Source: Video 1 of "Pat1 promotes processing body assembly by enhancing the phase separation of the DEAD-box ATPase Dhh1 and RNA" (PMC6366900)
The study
The authors ask how the assembly of processing bodies (PBs), cytoplasmic granules of mRNA and mRNA-decay proteins, is controlled in Saccharomyces cerevisiae, looking at the proteins Pat1, Dhh1 (a DEAD-box ATPase) and Not1.

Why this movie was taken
It shows live cells with wild-type PAT1 treated with 10 µM hippuristanol, a drug that inhibits eIF4A and so blocks translation initiation, allowing PBs to be studied without glucose starvation. A companion movie shows cells with a Pat1 mutant that cannot bind Dhh1. The cells carry two PB components with fluorescent tags, Dhh1-GFP and Dcp2-mCherry. There are three panels of the same field, without printed labels: two grey single channels, and a green/red merge on the right. The left is probably Dhh1-GFP and the middle Dcp2-mCherry. Wide-field fluorescence, single plane, one image every 5 min for 2 h, played at 7 fps; the file repeats frames. No clock or scale bar is visible.

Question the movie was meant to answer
Does the distribution of Dhh1 and Dcp2 in the cells change during hippuristanol treatment, and if so when, where and in how many cells?

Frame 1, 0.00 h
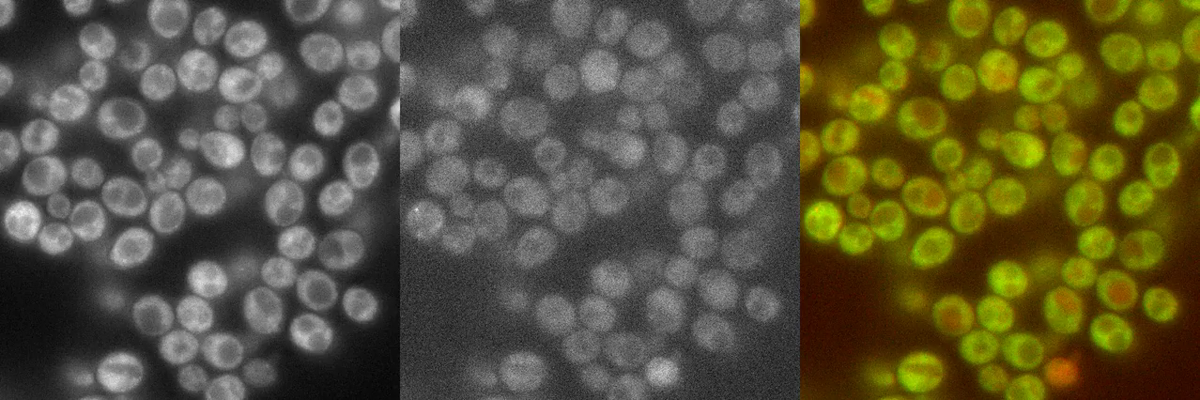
These budding yeast cells are still keeping their mRNA-decay machinery dispersed. Dhh1-GFP (probably the first channel) fills the cytoplasm smoothly and is dimmer in large round compartments, most likely vacuoles. Dcp2-mCherry is fainter and also diffuse. Apart from a tiny Dcp2 speck in one bright cell, I see no convincing granules, so the pool is essentially unassembled at the start.

In growing yeast, eIF4A helps ribosomes load onto mRNAs, and most messages are held in polysomes. Dhh1, a DEAD-box ATPase, binds mRNAs leaving translation, Pat1 links it to the decapping machinery, and Dcp2 is the decapping enzyme. Other work shows that ATP- and RNA-bound Dhh1 favours condensation with mRNA, whereas Not1 stimulates its ATPase and promotes turnover. Hippuristanol inhibits eIF4A, so it should release mRNA from ribosomes without the energy and pH changes of glucose starvation. The test is whether that supply, with wild-type Pat1 able to bind Dhh1, is enough to drive both proteins into shared foci.

The vacuoles look relatively rich in the Dcp2 channel, perhaps from autofluorescence or mCherry that survives vacuolar proteolysis. One cell with strong signal there but little Dhh1-GFP is probably dead or dying, so neither should be read as PB assembly.

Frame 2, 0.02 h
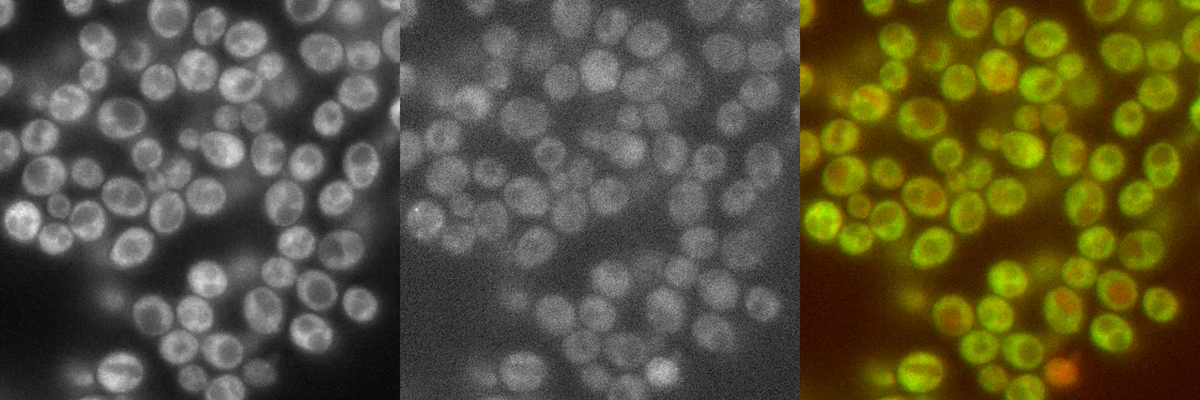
Dhh1-GFP and Dcp2-mCherry are still dispersed: the cytoplasm remains smooth, the vacuoles keep their outlines, and no new foci appear in either channel. The lone Dcp2 speck in the bright cell is also unchanged.

This sameness says little about the cells' response. Images were taken every 5 min and the file repeats frames, so this picture, nominally about a minute later, is almost certainly the same exposure shown again. It therefore cannot show that the Dcp2 speck is stable, or that the drug has had no effect yet. In yeast generally, ribosomes already elongating finish and run off within minutes of an initiation block, so mRNA available to Dhh1 and Pat1 could begin to rise before the next true time point. Any assembly has to be judged from there.

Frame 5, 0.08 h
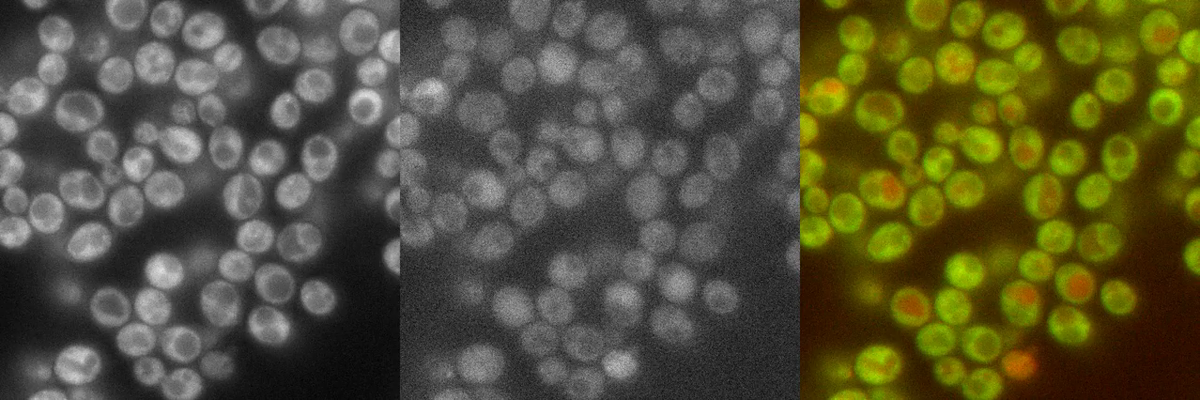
At the first genuinely new time point, about 5 min in, the cells still keep Dhh1-GFP and Dcp2-mCherry dispersed. Dhh1 remains smooth in the cytoplasm around its darker vacuoles, and I see no convincing focus shared by the two proteins in any cell. The drug may already be releasing mRNA from ribosomes, but the movie does not report translation. If it is, the freed mRNA has not yet gathered Dhh1 and Dcp2 into granules large enough to detect; smaller assemblies, or ones outside this single plane, could be missed.

The whole field has shifted, carrying the bright cell with the Dcp2 speck out of view, so that speck's fate is unknown. Some vacuoles have a different outline and stand out more in the Dcp2 channel. They may have moved, or the focal plane may have changed; either way the signal is broad and fills the vacuole, unlike a PB.

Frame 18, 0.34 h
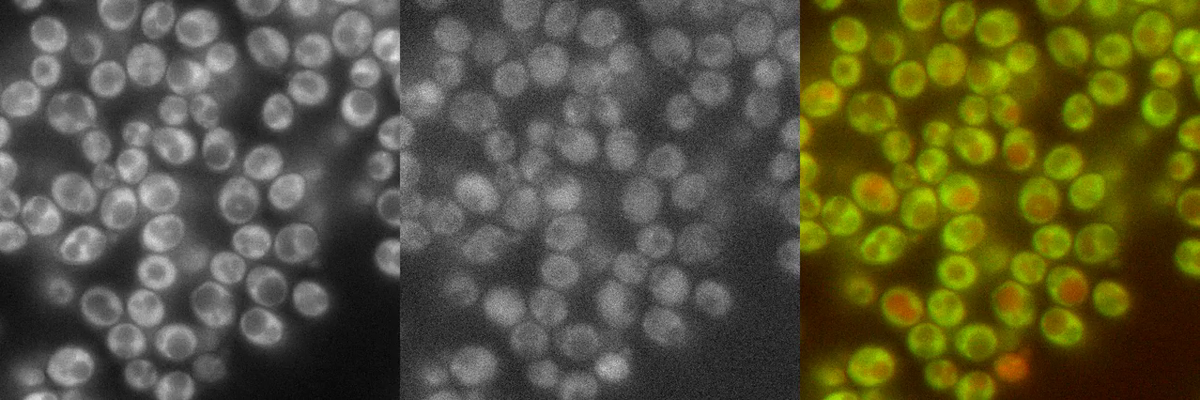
At about 20 min the cells still hold most of their Dhh1-GFP and Dcp2-mCherry dispersed, but small assemblies have begun to show up occasionally. At the roughly 10 min time point, two mid-field cells, a few cell widths apart, each carried a compact Dhh1 focus in otherwise smooth cytoplasm, with a faint Dcp2 speck at about the same place, as a PB should. By 15 min neither focus was visible, and I see no convincing shared focus now.

The foci may have dissolved, or simply moved out of this single plane. The second is plausible because one of those cells showed a clear central vacuole by 15 min where its cytoplasm had looked nearly uniform, so the plane or its contents moved. These few foci therefore do not establish a drug response. If initiation is blocked, any released mRNA has not yet driven widespread visible condensation; PB assembly may need more mRNA–Dhh1–Pat1 complexes, or more time to coarsen, than 20 min provides.

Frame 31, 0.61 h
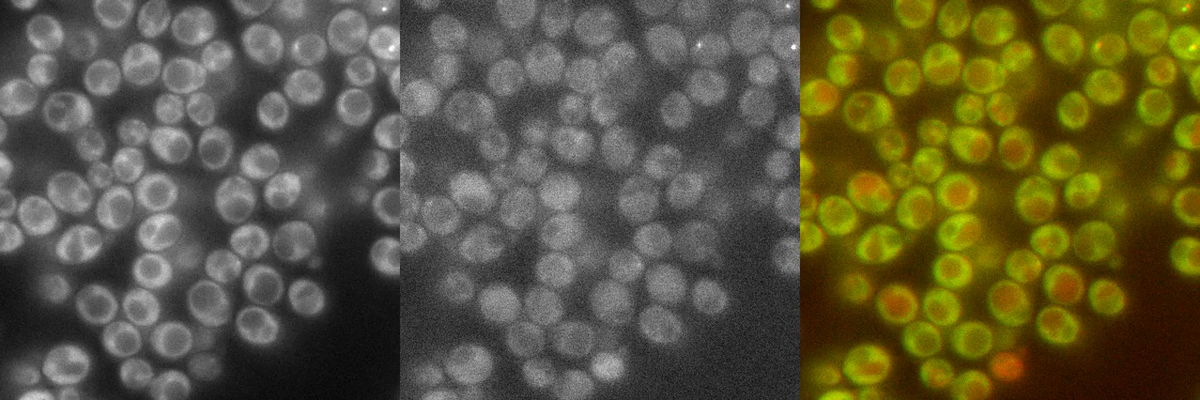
Dhh1 and Dcp2 are now meeting in compact, PB-like granules, but only in a few cells at a time. At about 25 min, one mid-field cell held a strong, slightly elongated Dhh1-GFP focus at its edge, matched by Dcp2-mCherry, and a cell at the margin of the field carried more than one Dhh1 focus. By 30 min the mid-field focus was gone, and small Dhh1 foci marked two other cells. Now, at about 35 min, those too are missing, while three cells near the upper edge of the field carry sharp Dcp2 specks, each with Dhh1 at about the same place. One of them is the marginal cell, which had lost its strong foci at 30 min.

Repeated colocalization supports real PB assembly, probably as mRNA released by the initiation block binds Dhh1 and Pat1 and brings in Dcp2. The foci's brief appearances could mean rapid dissolution, but mobile granules crossing a single plane would look the same at 5 min intervals. Motion is the likelier reading: in starved yeast, about 20 min of cycloheximide is needed to clear roughly 60% of Dhh1-GFP PBs [PMC5096884]. Most cells still keep both proteins diffuse, with no obvious loss of cytoplasmic Dhh1, so any visible condensation remains sparse and uses little of the pool.

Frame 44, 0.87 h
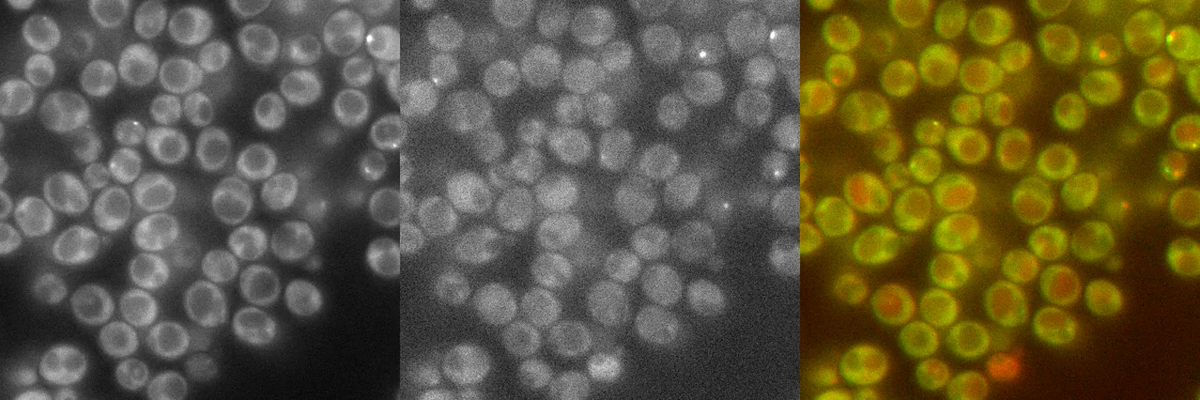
Dhh1 and Dcp2 are now forming PB-like granules in more cells at once, though still a minority. At about 40 min the cells showed almost no Dhh1-GFP foci and little more than one Dcp2 speck, in a small dim cell. At about 45 min several cells carried compact Dhh1 foci, the brightest in a small mid-field cell, and the clearest had Dcp2-mCherry at the same place. By about 50 min that cell holds a weaker focus on a different side, its neighbour has a new one, and the cells at the right edge have strong foci.

The mid-field cell may contain one granule that moved, which favours motion through the plane over dissolution, but a second granule could look the same. Some foci are clear in only one channel: Dcp2 specks in dim cells, a Dhh1 dot in another. Unequal composition, or movement between exposures, could explain that. Rising numbers fit mRNA released by the initiation block accumulating with Dhh1 and Pat1, yet most of both proteins stays diffuse.

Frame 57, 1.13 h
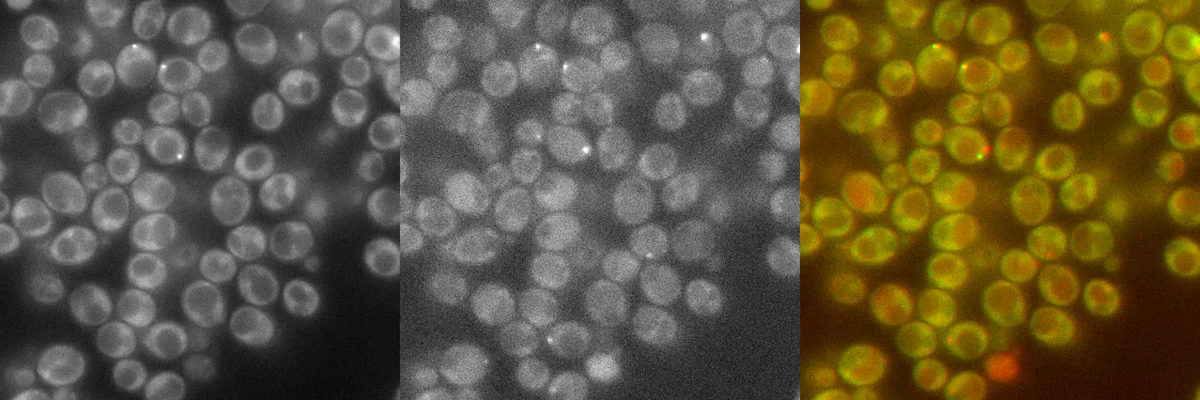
PB-like granules keep appearing in these cells, but in changing places and numbers. At about 55 min, few Dhh1-GFP foci were visible. By the next new time point several cells carried them, most with Dcp2-mCherry alongside. Now three cells in the upper and middle field show clear Dhh1 foci, each with Dcp2 nearby, while most cells stay diffuse. The dip means the steady rise I suggested earlier is not yet established.

One dim cell near the upper right shows a Dcp2 focus throughout, shifting position, with Dhh1 varying from faint to clear. This suggests a persistent, mobile granule, though replacement between images is possible. In the brightest focus, Dhh1 and Dcp2 lie side by side rather than overlapping, probably because the granule moved between channel exposures; separate granules could look similar. Together, this favours PBs moving through the plane, so single images probably undercount cells containing them.

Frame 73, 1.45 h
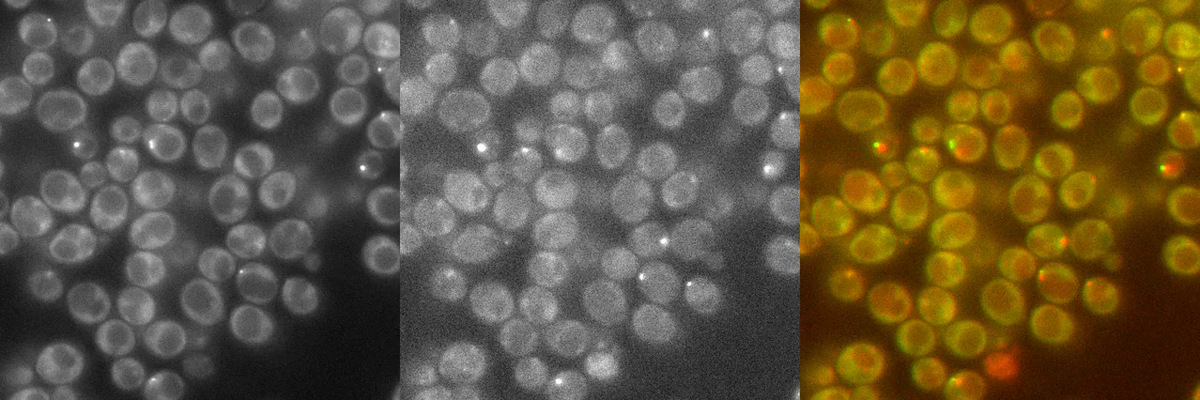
The cells now hold more PB-like granules at once than before, and individual cells keep showing them. The brightest mid-field cell carried Dhh1-GFP on its lower side, then its upper side, then its left. It lacked a clear focus at about 80 min, then showed an elongated or paired one on the left. Its lower-left neighbour gained a focus at about 75 min that shifted along its edge by the next image. This favours lasting, mobile PBs that leave and re-enter the plane, although dissolution and reassembly remain possible.

A small dim cell kept its Dcp2-mCherry focus at about 75 min while its Dhh1 focus was missing; neither was in view at 80 min, and both were back by 85 min. Motion between exposures, and through the plane, probably explains this.

About a dozen cells now have clear Dcp2 foci, some with weak or no Dhh1, against eight or nine at the previous frame. The higher level was reached by about 75 min and has held at the three latest time points, so the rise is more convincing now, probably as untranslated mRNA keeps engaging Dhh1 and Pat1, yet most cells still look diffuse.

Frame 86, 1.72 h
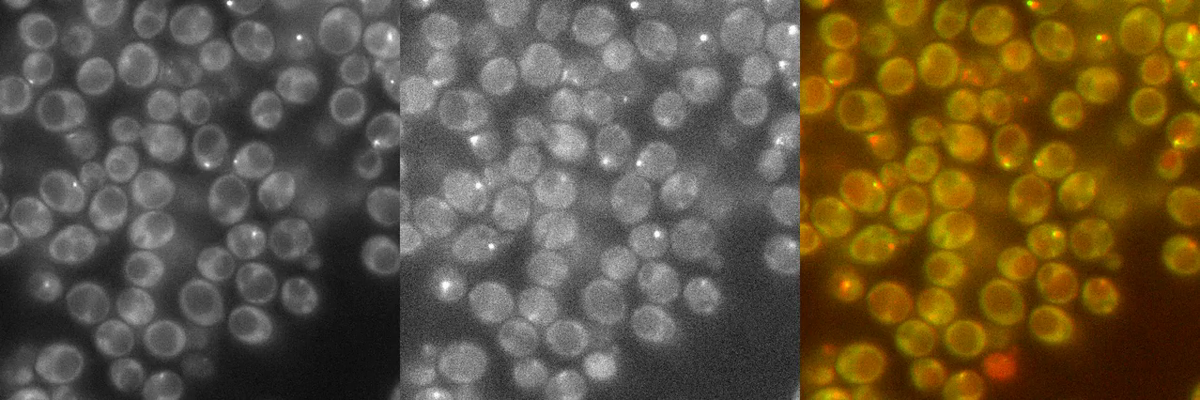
The cells continue to build PB-like granules, and some probably keep them from one image to the next. A cell near the upper left showed a focus of Dhh1-GFP with Dcp2-mCherry at three successive new time points, each time at a different place on its edge. That favours a mobile, lasting granule, though replacement remains possible. The small dim cell lacked its focus for about 10 min, then regained a strong Dcp2 signal with little Dhh1, so absence from one plane need not mean dissolution.

About twenty cells now show Dcp2 foci, and most of these have Dhh1 at or near the same place, including two mid-field neighbours that had none at the previous frame. The count had stayed near a dozen through about 95 min, so nearly all of this rise comes in one 5 min step; part of it could be a favourable focal plane. Most cells still look diffuse. Continued mRNA supply to Dhh1 and Pat1 probably sustains the granules, while Not1-stimulated ATP hydrolysis could limit them, but neither process is visible here.

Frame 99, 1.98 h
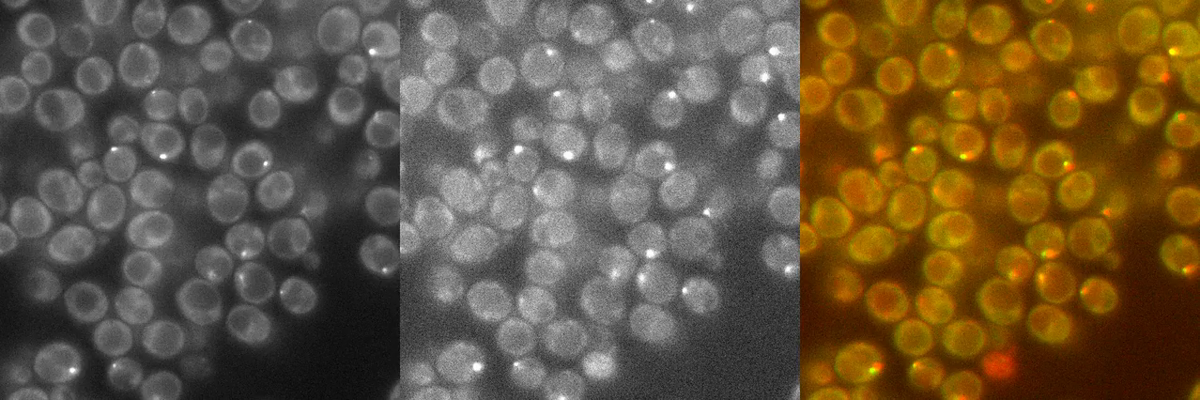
PB-like granules hold at about the level of the previous frame: at the three new time points fifteen to twenty of the roughly seventy cells in view carry clear Dcp2-mCherry foci, most with Dhh1-GFP alongside. Formation and loss from the plane now roughly balance, so assembly may be approaching a plateau, but 15 min of counts that fluctuate this much cannot settle it.

Individual cells support persistence. A small mid-field cell gained a focus at its upper edge and kept it through all three new time points. Its larger neighbour showed one on its left, lost it, then showed a strong one at its lower edge; a third cell did much the same from left to right. Lasting granules moving through the plane explain this most simply, though reassembly remains possible.

Dhh1 sits to the same side of Dcp2 in most cells, by a small constant distance that the cell outlines share, so that part is a channel offset. Many pairs are separated further, and in varied directions, which still points to granules moving between the two exposures.

Most cells still show mainly diffuse protein. Wild-type Pat1 therefore permits PB assembly under hippuristanol, probably through its link to Dhh1, but that needs the mutant comparison.

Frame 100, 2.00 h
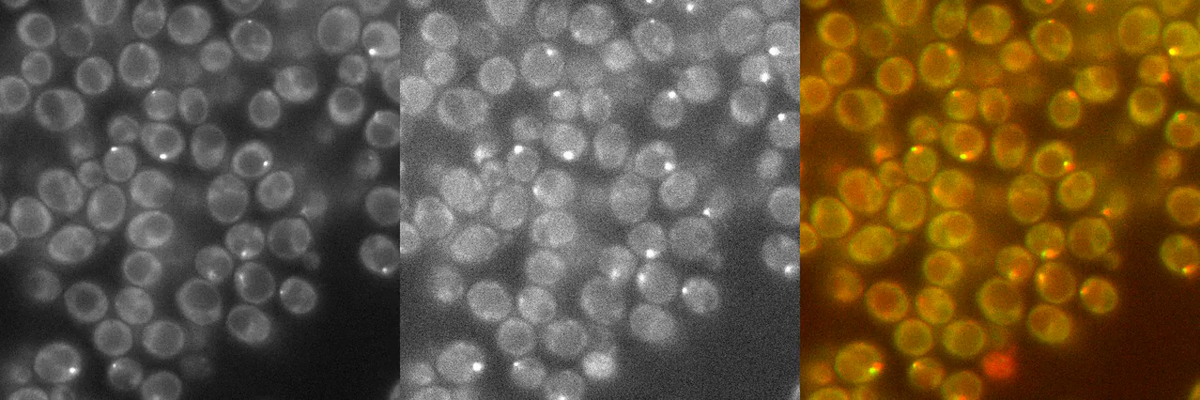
The cells end the movie as the last note left them: PB-like granules of Dcp2-mCherry, most with Dhh1-GFP alongside, in roughly twenty cells, and both proteins still largely diffuse in the rest. Every focus and vacuole outline is unchanged, so this is almost certainly the same exposure repeated. It adds no evidence that individual granules persist, or that assembly has reached a plateau.

Over the two hours, the cells went from almost no shared foci to sparse, fluctuating ones after about 10–35 min, then to foci in a clear minority by the end. That slow, uneven course fits untranslated mRNA gradually engaging Dhh1 and Pat1, probably as hippuristanol blocks initiation. However, the movie shows neither mRNA nor translation and has no untreated control, and a single plane probably undercounts the cells with PBs. Whether Pat1–Dhh1 binding is required rests on the mutant movie.

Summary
In budding yeast, mRNAs leaving translation can bind Dhh1, which Pat1 links to decapping factors such as Dcp2; enough of these complexes condense into PBs. Hippuristanol should supply such mRNA by inhibiting eIF4A. At the start and at 5 min, the cells kept Dhh1-GFP and Dcp2-mCherry diffuse, with only one Dcp2 speck noted. Small foci appeared in two cells at about 10 min and in a few others at 25–35 min, but came and went. Several cells carried foci by about 45–50 min, with dips near 40 and 55 min. Clear Dcp2 foci marked eight or nine cells at 65–70 min, about a dozen at 75–95 min, and fifteen to twenty of roughly seventy from about 100 min to the end, most with Dhh1 alongside. Foci changing position within the same cells, and Dhh1–Dcp2 pairs displaced in varied directions, favour mobile, lasting granules crossing the focal plane, although dissolution and reassembly remain possible. Most cells still looked diffuse, so condensation was slow and uneven; after acute glucose starvation, yeast P-bodies are clearly visible within 10 min [PMC10312499]. Translation, mRNA and Not1 activity were not visible.

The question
Yes: both proteins go from almost wholly diffuse to sharing compact foci in a minority of cells, and the movie answers this well for timing and only partly for number. The start (0.00 h) and 0.34 h show essentially dispersed protein, 0.87 h shows foci in several cells, 1.45 h in about a dozen, and 1.72 and 2.00 h in about twenty, with no clear rise between the last two. The foci lie in the cytoplasm, often near the cell edge beside the vacuole. Timing is limited to 5 min steps, and a single plane probably undercounts cells with PBs. Dhh1–Dcp2 pairing is convincing, though a small constant channel offset and granule motion limit precise overlap. In the companion movie of the Pat1 mutant that cannot bind Dhh1, at most two or three Dcp2 foci of comparable contrast appear at any time under the same drug. That argues that the foci are not produced by imaging alone and that Pat1–Dhh1 binding matters for them. There is still no untreated wild-type control, so the drug's causal role is not shown here.

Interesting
The cells barely grow. From 0.34 to 2.00 h the same cells keep nearly the same arrangement, their outlines gain only about a tenth in area, and no obvious new buds appear, which would fit blocked protein synthesis. I am moderately sure; mounting stress could do the same. Untreated cells and a puromycin or methionine-analogue assay would test it.

Neighbouring cells respond very differently under the same drug. Cell-cycle stage, drug uptake or Pat1 level could set each cell's threshold, but the single plane could exaggerate the difference. I am fairly sure of the unevenness, less so of its cause. Z-stacks with a cell-cycle marker and tagged Pat1 would help.

Diffuse Dhh1-GFP dims by about a quarter while diffuse Dcp2-mCherry appears to brighten. Dhh1 dims at least as much in the mutant movie, which has almost no foci, so recruitment into PBs is unlikely to explain it. Bleaching or display scaling is most likely; loss of Dhh1 without resynthesis is a weaker possibility. Fewer exposures, fixed display scaling and a Dhh1 immunoblot would separate these.

